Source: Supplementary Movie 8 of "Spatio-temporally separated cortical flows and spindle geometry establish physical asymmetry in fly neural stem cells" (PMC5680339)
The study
The authors film dividing neuroblasts (neural stem cells) of third-instar Drosophila larvae and test, with photoconversion, drugs, mutants and laser cutting, how Myosin distribution at the cell cortex is controlled and how it relates to the size difference between the two daughter cells.

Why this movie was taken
It is part of the laser-cutting experiments, and shows the condition without a mitotic spindle. The neuroblast is in an intact brain lobe, is mutant for rod (a spindle-assembly checkpoint component) and is treated with colcemid, which depolymerises the spindle. A pulsed UV laser cut the cortex in anaphase. Single grey channel: Sqh::GFP, the tagged regulatory light chain of non-muscle Myosin II (white). The yellow arrow marks the cutting site; a yellow box marks the lesion. Imaged every 10 s; the printed clock runs from -10 s to 150 s, in seconds before and after the cut. Scale bar 5 µm. The frames carry no label for the cell's apical and basal sides.

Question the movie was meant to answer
In a cell without a spindle, what happens to cortical Myosin after the cortex is cut in anaphase, and where is Myosin found over time?

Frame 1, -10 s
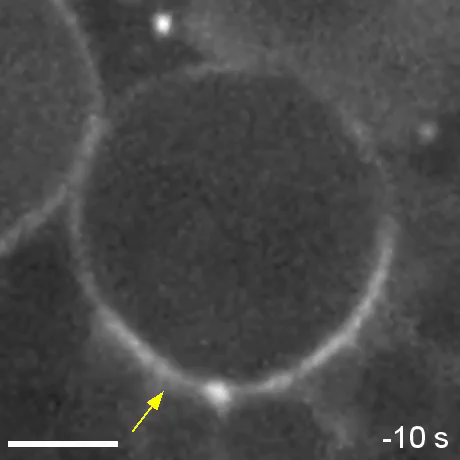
This neuroblast is leaving mitosis without a spindle: colcemid has removed its microtubules, and loss of Rod lets it enter anaphase anyway, when the checkpoint would normally hold it. Sqh::GFP reports non-muscle Myosin II, the motor that tensions the cortical actin under the membrane. In normal fly neuroblasts, Myosin is uniform around the cortex in metaphase, then leaves the apical pole first and the basal pole later, so the apical side expands more and the furrow forms nearer the basal side, giving a large stem cell and a small daughter. Apical polarity proteins and the spindle both contribute to this timing.

Here the cortex is already polarised. Myosin forms a continuous crescent over one half, ending quite abruptly on one flank, while the opposite pole keeps only a faint line. The enriched half is probably basal. Asymmetry therefore exists without a spindle, yet the cell is still round, about 14 µm across, with no furrow. The bright spot on the crescent could be a midbody remnant or a contact with an earlier daughter.

The laser will cut within this Myosin-rich cortex, testing whether Myosin stays in place, recoils, or redistributes when cortical continuity is broken and no spindle can guide it.

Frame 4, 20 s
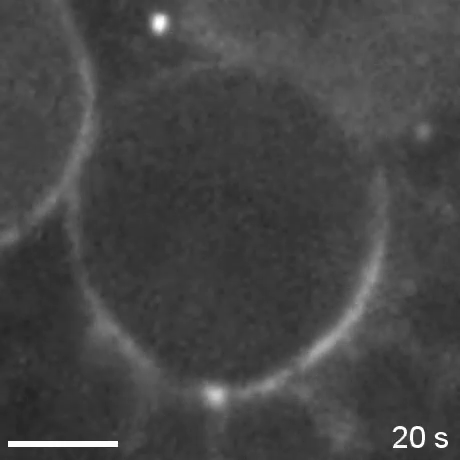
The laser has broken the continuity of the Myosin cortex, and the neuroblast has not repaired it within 20 s. Sqh::GFP disappears at the cut, between the left arm of the crescent and the bright spot, and the gap of about 2 µm neither refills nor opens widely. The spot stays put, so it is probably anchored to a neighbour or a remnant, and the cell stays round without a bleb. Bleaching could remove signal too, so the gap alone does not prove that the cortex was severed.

The two arms now differ. The arm ending at the wound dims, while the opposite arm stays bright and its upper edge reaches roughly 2 µm further toward the Myosin-poor pole. Cortex sliding away from the cut, pulled by its own tension, could explain this, but so could local recruitment or a small focus shift; the abrupt edge had already softened at 0 s. The Myosin-poor pole fades further, so clearing there probably continues without a spindle. No furrow has formed.

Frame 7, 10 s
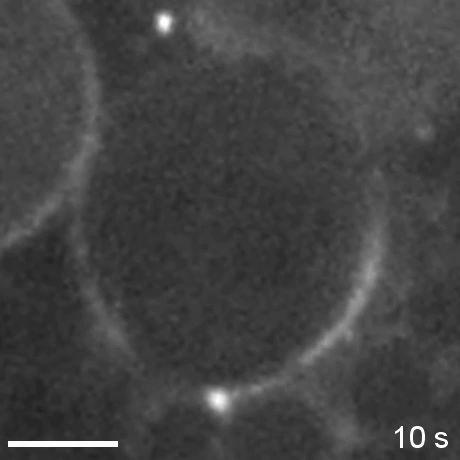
The neuroblast begins to narrow the Myosin gap and then loses more cortex, apparently to a second cut. By 30 s the wounded arm of the crescent reaches slightly closer to the bright spot, by half a micrometre at most, probably because Myosin and actin were being recruited or flowing in. The clock then returns to 0 s with a new lesion marked at that arm's tip; because landmarks keep drifting steadily, this looks like a repeat cut rather than a replay.

Ten seconds later the gap is about 4 µm, roughly twice its earlier width. Recoil of tensed cortex would explain that, but so would bleaching or ablation of Myosin. The opposite arm remains the most enriched cortex, yet its Sqh::GFP falls by about a fifth, and its end nearest the Myosin-poor pole fades by roughly half. Loss may therefore be starting beyond the lesion, although part of the uncut neighbour's cortex dims too. The Myosin-poor pole may be bulging by about 0.5 µm, but no furrow has formed.

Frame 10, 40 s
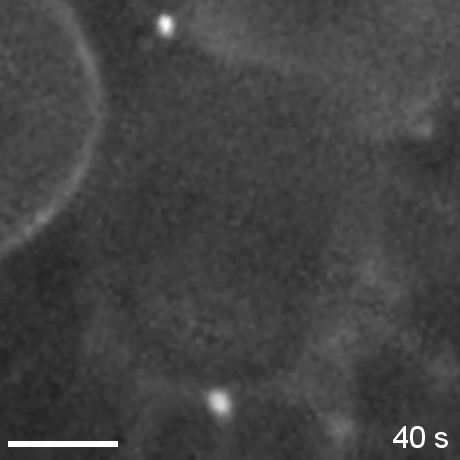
The neuroblast loses its Myosin crescent within about 30 s, not only beside the cut but along both arms. The wounded arm is almost gone by 20 s; the opposite arm blurs at the same time, leaves a short remnant on its flank at 30 s, and has no distinct cortical line by 40 s. A neighbouring cell keeps a sharp Myosin cortex and the bright spots stay visible, so general bleaching or a whole-field focus shift is unlikely.

Myosin is probably being released from the cortex, since the interior brightens by nearly a tenth and a diffuse haze replaces the crescent, though tissue above or below could add to that haze. The cut may have triggered this by relaxing cortical tension or damaging the cell. Scheduled clearing of the presumed basal side is a weaker explanation: it normally leaves Myosin at the furrow, and it is delayed in neuroblasts without a spindle [PMC4544045], whereas here both flanks lose it together. Myosin does not reappear at the opposite pole or form a furrow, and with the outline lost, further bulging cannot be judged.

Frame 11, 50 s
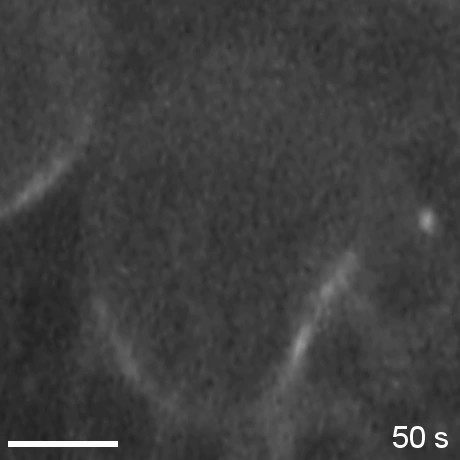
The neuroblast has cortical Myosin again on both flanks of its presumed basal half, probably because motor released to the cytoplasm is starting to return. The imaged plane changes in the same 10 s: both earlier bright spots vanish, a different spot appears and the neighbour's cortex changes outline. The return therefore cannot be timed exactly, and some Myosin could have persisted at this depth. The earlier loss still stands, because it occurred while the neighbour and the bright spots stayed sharp in one plane.

Myosin remains unequal: the arm opposite the wound is about twice as bright and patchy, the wounded arm fainter, with a weak stretch of about 4 µm between them. That stretch lies at the basal tip and toward the opposite arm; the faint wounded arm already runs past the region where the lesions were marked, so the cut site itself is probably not the emptiest cortex. The Myosin-poor pole shows no distinct line, so the asymmetry holds without a spindle. Both arms look straighter and converge toward the basal tip, which could mean contraction or flattening against neighbours, but the plane change prevents a firm reading. No furrow is recognisable.

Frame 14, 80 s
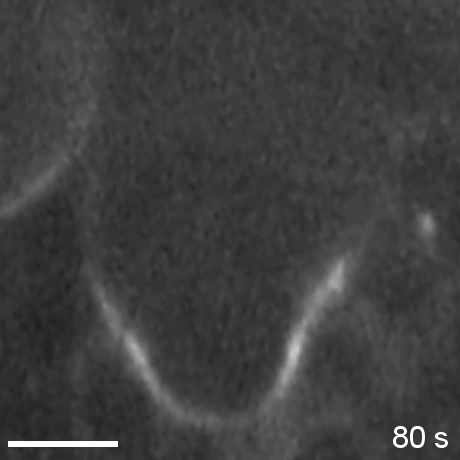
The neuroblast rebuilds a continuous Myosin cortex around its presumed basal half within 30 s, without a spindle. The weak stretch at the basal tip fills first from the wounded arm, by 60 s, and joins the opposite arm as a thin, unbroken line by 80 s. Sqh::GFP nearly triples on the wounded arm and rises by about three quarters on the other, while the neighbour's cortex does not brighten and the interior dims slightly. Myosin is therefore probably being recruited from the cytoplasm, perhaps with some flow along the cortex. Wound repair, which draws Myosin and actin to damaged cortex in other cells, could add to this, but the intact flank gains Myosin as well, so the return is not confined to the cut.

The bright flank patches face each other and move closer, from about 7.8 to 7.2 µm. The flank opposite the wound now bends slightly inward below a faint, wider cortex. This could be an early furrow around a small basal daughter, though one-sided flattening against a neighbour remains possible. Myosin has not accumulated at the opposite pole.

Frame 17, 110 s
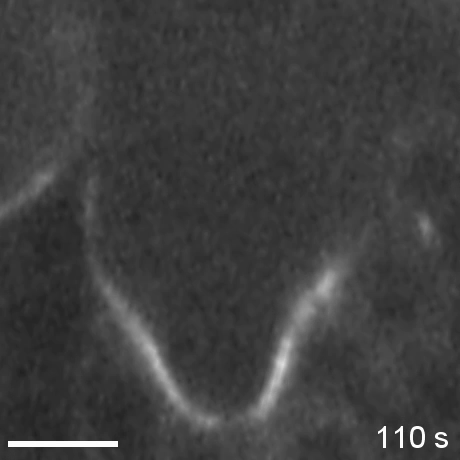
The neuroblast now contracts its presumed basal half from both sides, with no spindle to position a furrow. The two Myosin-rich flanks approach steadily, from about 7.2 to 6 µm apart, while the neighbour's cortex and the tip of the cell hardly move. This makes one-sided flattening against a neighbour less likely. Earlier work on spindle-less neuroblasts found that they clear Myosin apically and start a strongly basal-shifted constriction [PMC4544045], and the same polarity-dependent mechanism probably acts here.

Sqh::GFP strengthens along the wounded arm, and both bright stretches extend toward the basal tip. Cortical flow or local recruitment could do this, and I cannot separate them. The tip also gains Myosin overall, but a stretch of about 1.5 µm stays thin and hardly brighter than at 80 s, so it lags behind the flanks; slower recruitment, local clearing or focus could explain that.

Myosin does not return to the opposite pole. Both flanks bend slightly, but they remain far apart, so this is at most an early constriction.

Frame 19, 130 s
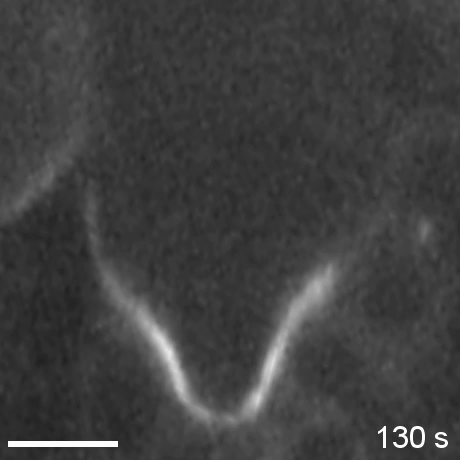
The neuroblast keeps squeezing its presumed basal half, and the wounded side now contributes at least as much as the intact one. About 3 µm from the tip, the Myosin-rich flanks draw together from roughly 5.7 to 4.7 µm, while the tip and the upper part of the wounded flank barely move. The wounded arm brightens by about a third, until it equals the intact one, and develops a clear inward bend, although the neighbour's cortex dims slightly. Its Myosin is therefore probably being recruited or compacted as the cortex contracts, showing that the cut did not permanently disable this side.

The thin stretch at the tip also gains Myosin, so the line is now clearly continuous, at a lower level than on the flanks.

The basal half narrows along its length into a taper, with no wider bud beyond a neck. This looks more like broad basal contraction than a focused cytokinetic ring. Displaced cytoplasm probably moves toward the Myosin-poor pole, whose outline remains unseen and where Myosin does not reappear.

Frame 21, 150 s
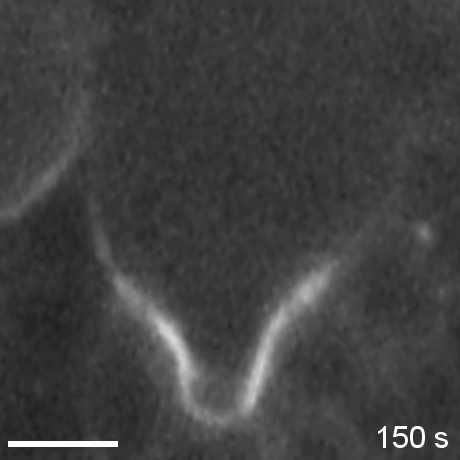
The neuroblast tightens its presumed basal half further, and the contraction begins to look more local. About 3 µm from the tip, the flanks draw in from roughly 4.6 to 3.4 µm apart, with both sides contributing about equally, while the tip stays put. By 150 s the wounded flank has a kink about 2 µm from the tip, and below it the wall turns nearly parallel to its partner. This is the first hint of a neck with a small pocket beyond it, so the simple taper I described at 130 s is changing, though no closed ring or separate daughter is visible.

Sqh::GFP remains strong along both flanks and weaker but continuous at the tip, without clear further brightening. The existing Myosin is therefore probably doing the pulling. A faint haze across the pocket could be ring Myosin seen obliquely, or blur.

Myosin never reappears distinctly at the opposite pole. After its loss it has returned to one side without a spindle, probably guided by cortical polarity, but over several micrometres of flank and across the tip rather than in a narrow furrow band. The spindle is probably what normally confines it.

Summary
Non-muscle Myosin II tensions the cortical actin of this neuroblast. Its uneven distribution lets one part of the cell contract while the rest yields. At -10 s Myosin already forms a crescent over the presumed basal half, without a spindle. The first cut opens a gap of about 2 µm, which narrows only slightly by 30 s. The clock then returns to 0 s, apparently for a second cut, and the gap is about 4 µm at 10 s. By 40 s the whole crescent has left the cortex, on the intact side as well, while the interior brightens and a neighbour keeps its Myosin. The imaged plane changes by 50 s, when two unequal arms are visible. Myosin then brightens on both flanks and closes a thin line across the basal tip by 80 s, while the interior dims. From 80 to 150 s the flanks converge from about 7.2 to 3.4 µm apart, although exact positions differ. A small pocket forms, but division is not seen to finish. Cortical polarity probably guides where Myosin returns.

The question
After cutting in anaphase, Myosin is lost from the visible cortex of the cell, not just at the wound, and then returns without a spindle. It returns to the presumed basal half, along both flanks and more weakly across the tip, and never distinctly to the opposite pole. The 10 and 40 s frames show the loss; 50, 80 and 150 s show return and constriction. In the companion cut with a spindle, Myosin also disappears, within about 30 s, and is back from about 70 s, but as two furrow patches 2–3 µm long with the basal tip clear. The spindle is therefore probably not needed to bring Myosin back, but helps confine it. Whether it returns by recruitment, flow or both stays open. The plane change between 40 and 50 s, the repeat cut, the unlabelled polarity and the single cell limit the timing and the cause.

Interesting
First, the interior brightens as the crescent vanishes and dims as the cortex refills, here and in the companion cell. Myosin may be released to the cytoplasm and reused. I am fairly sure of the pattern, less of the source. Photoconverting Myosin before the cut would show whether the same molecules return.

Second, Myosin is strong on both flanks and weaker at the tip (110–150 s), in a broad zone rather than a ring. Polarity may set a wide contractile region that spindle signals normally narrow. Uncut spindle-less neuroblasts also start a basally shifted constriction, which fails to complete [PMC4544045]. Three-dimensional imaging with a basal marker and Anillin, with and without cuts and spindles, would test this.

Third, the wounded flank refills and later contracts about as much as the intact one, within about two minutes. I am fairly sure both flanks move, but not that the cut severed the cortex rather than bleaching it. A membrane and actin marker, plus a bleach-only control, would separate the two, and show whether cell-wide loss needs a real cut.

